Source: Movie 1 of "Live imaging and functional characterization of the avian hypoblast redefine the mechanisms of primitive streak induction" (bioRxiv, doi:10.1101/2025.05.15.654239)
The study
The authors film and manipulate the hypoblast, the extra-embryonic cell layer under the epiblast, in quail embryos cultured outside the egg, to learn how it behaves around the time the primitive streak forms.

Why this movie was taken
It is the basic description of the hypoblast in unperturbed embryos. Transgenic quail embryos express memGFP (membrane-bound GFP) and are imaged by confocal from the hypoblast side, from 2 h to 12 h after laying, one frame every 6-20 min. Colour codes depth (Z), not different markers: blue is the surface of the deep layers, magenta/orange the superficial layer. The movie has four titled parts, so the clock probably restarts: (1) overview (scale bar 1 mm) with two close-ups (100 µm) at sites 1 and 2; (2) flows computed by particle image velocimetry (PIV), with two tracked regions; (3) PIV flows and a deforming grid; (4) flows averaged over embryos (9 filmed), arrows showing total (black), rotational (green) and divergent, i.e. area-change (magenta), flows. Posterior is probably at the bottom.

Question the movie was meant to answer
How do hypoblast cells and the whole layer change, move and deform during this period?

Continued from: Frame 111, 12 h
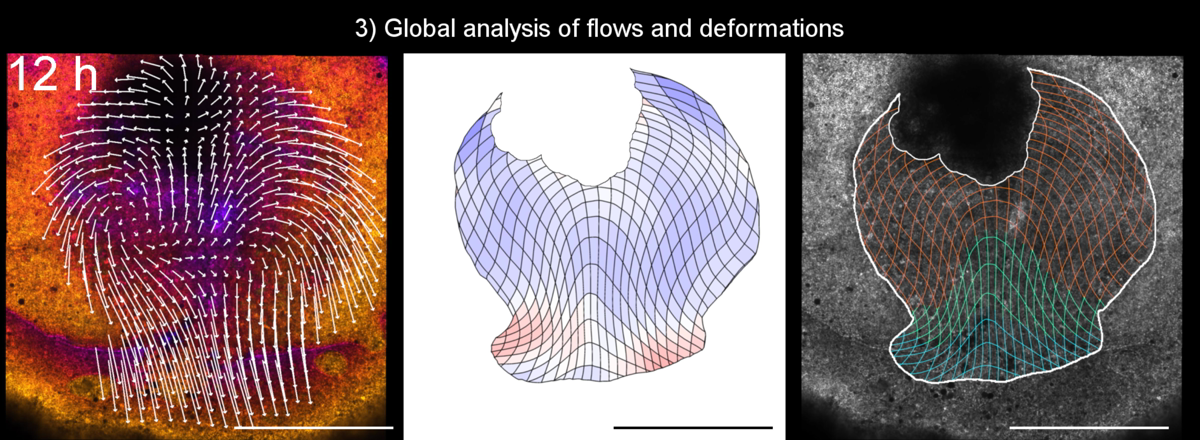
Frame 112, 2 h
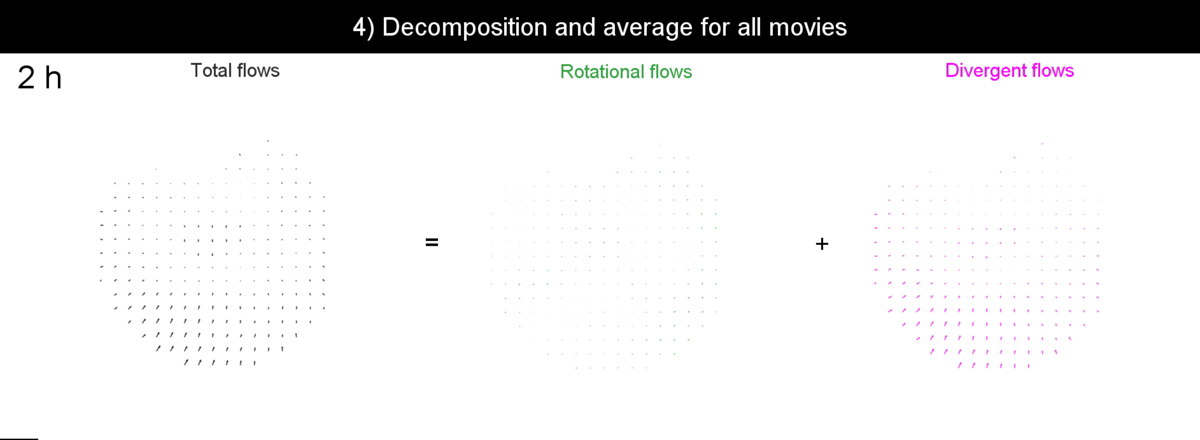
At 2 h, the hypoblast's organised motion is mainly area change, with almost no rotation. The clock has restarted and this map averages embryos, so it is not a sudden slowing after 12 h. The divergent flow nearly reproduces the total flow, and the rotational arrows are barely detectable. Posterior tissue probably moves anteriorly and inward from both flanks, and its speed falls toward the centre, so the posterior layer should be contracting.

This supports the single-embryo evidence that posterior crowding precedes the vortices and need not be caused by them. The strong sideways stream seen there at 2 h is much weaker here, which favours drift or variation between embryos, although one posterior flank still moves slightly faster.

Active shrinkage of hypoblast cells, or coupling to an epiblast contracting near the margin, could drive this. Averaging could hide small vortices that differ between embryos, and motion alone cannot identify the force.

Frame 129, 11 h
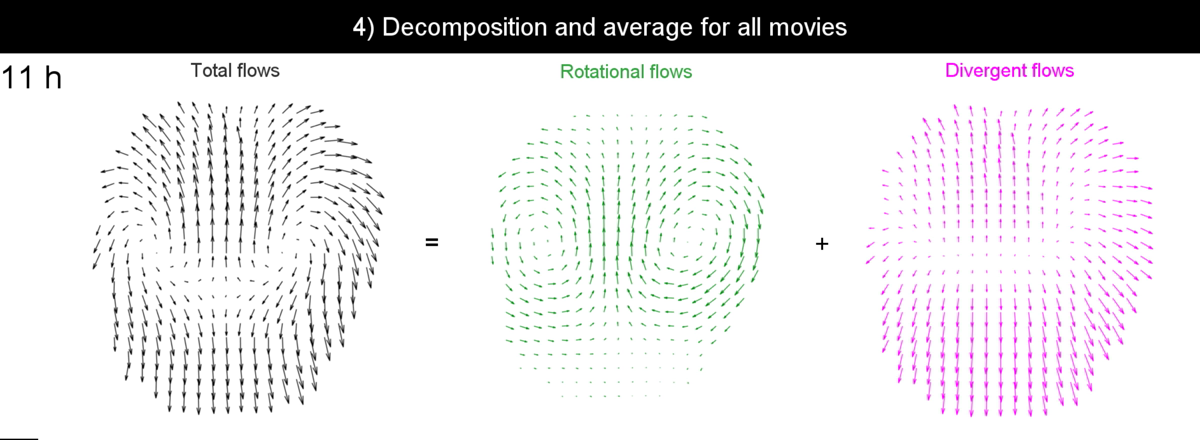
Across the embryos averaged here, the hypoblast's early contraction is strongest around 3 h and fades by 4 h. Area-conserving rotation takes over next, and rapid expansion is then added to it. The vortices emerge around 5 h, mature by 7 h and peak near 9 h, while divergent flow stays comparatively weak until 8 h. By 9 h divergent flow has surged, pointing anteriorly ahead of a transverse divide and posteriorly behind it, and it is strongest around 10-11 h.

Rotation and expansion reinforce each other along the anterior midline. Posteriorly, rotation is weak and expansion carries tissue toward the margin, so the flow reversal reflects added expansion, not reversed vortices. Rotation itself persists at 11 h, only somewhat weakened.

Their separate timing suggests two drivers. In another movie of this study, a hypoblast separated from the epiblast by a filter hardly converges or elongates from 7 to 12 h but still gains area, although less than a sham control. Rotation therefore probably comes from traction by the epiblast's polonaise movements, while expansion is at least partly the hypoblast's own, with coupling to the epiblast or pull from the spreading blastoderm edge perhaps adding to it. The decomposition separates motions, not forces, and stronger expansion on one flank may reflect embryo variation.

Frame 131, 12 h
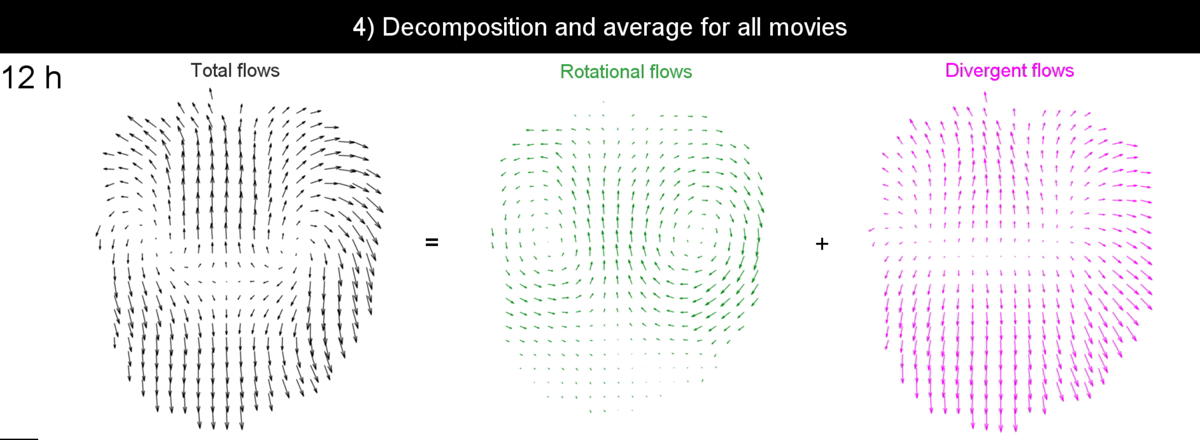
Rotation of the hypoblast is winding down while its expansion continues, so by 12 h area gain makes up a larger share of the motion. Averaged rotational flow weakens along the anterior midline and most clearly in one vortex, whereas the opposite flank still turns strongly. Divergent flow keeps roughly its 11 h strength and pattern, and the transverse divide stays almost fixed. This uneven decay supports two separate drivers: traction from an epiblast whose polonaise movements may be waning, and a steadier expansion, probably due in part to the hypoblast's own spreading and perhaps helped by the blastoderm edge. The left-right difference could be variation between embryos.

Tissue on both sides of the divide still flows toward the midline, and this inflow comes mostly from the area-conserving component. Midline extension therefore seems to combine convergence with spreading, through neighbour exchange and flattening that these maps cannot resolve. The gradual acceleration of the posterior retreat that I described in one embryo has no clear counterpart in the average, so it may be particular to that embryo.

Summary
The hypoblast matures from a loose, patchy layer into a more continuous, mechanically connected sheet that contracts, rotates and then stretches. At 2 h, memGFP outlines rounded cells and clusters, with presumed epiblast showing between them. These windows shrink or blur from 3-4 h, and by 11 h a mesh of joined polygons covers both close-up sites. From 2 to 4 h, posterior tissue moves anteriorly and inward and crowds, most strongly in the transition zone between the islands and the posterior hypoblast, while anterior tissue spreads. Twin counter-rotating vortices emerge around 5-6 h and strengthen until about 9 h, bending the posterior crescents into an anterior-pointing peak. From about 9 h, expansion is added: tissue parts around a nearly fixed transverse divide, the posterior midline lengthens, and area rises almost everywhere. By 12 h rotation wanes unevenly while expansion persists. The rotation resembles known epiblast polonaise movements (PMC7511600) and probably reflects traction from the epiblast; the expansion is probably in part the hypoblast's own, perhaps helped by the spreading blastoderm edge. No force was measured here.

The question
The movie answers the question clearly for the layer and partly for its cells. The layer contracts posteriorly, then rotates, then expands: the grid shows this from 2 to 12 h in one embryo, and the averaged maps show the same order across embryos. The tracked midline region loses a fifth of its area by 6 h, narrows until 9 h, then lengthens to about twice its 6 h length by 11 h. The close-ups travel with the tracked tissue, so the change from rounded cells at 2 h to a flatter mesh at 11 h happens largely in the same territories, although local exchange of cells remains possible. Neighbour exchange, division, cell loss and crawling are unresolved. Epiblast signal may contribute to PIV, especially early; from 7 h it is unlikely to create the pattern, because another movie of the study, showing a labelled hypoblast graft, displays similar vortices followed by outward flow.

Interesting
1. Contraction precedes the vortices (2-4 h in the average) and centres on the transition zone in the mapped embryo. It could reflect active hypoblast shrinkage or coupling to a contracting epiblast. I am fairly sure of the timing and place, not the cause. Imaging both layers together, and blocking actomyosin in each separately, would test it.

2. Rotation and expansion rise and fade at different times, suggesting separate drivers. I am fairly confident: in another movie of the study, a filter between the layers nearly abolishes convergence and elongation, yet the hypoblast still gains about a quarter in area, against nearly three quarters in the sham. Part of the expansion is thus independent of contact with the epiblast. Detaching the blastoderm edge would show how much of the rest is outward pull.

3. Around 11 h at site 1, cells look far less elongated than the region they occupy, and by 12 h compact deep clusters become distinct although the region is gaining area. The sheet may yield by neighbour exchange while cells bulge, are pushed by the streak or arrive from the epiblast. Exchange is likely; the clusters' origin is a guess. Mosaic nuclear labelling with tracking, photoconverted epiblast and optical cross-sections would distinguish these.

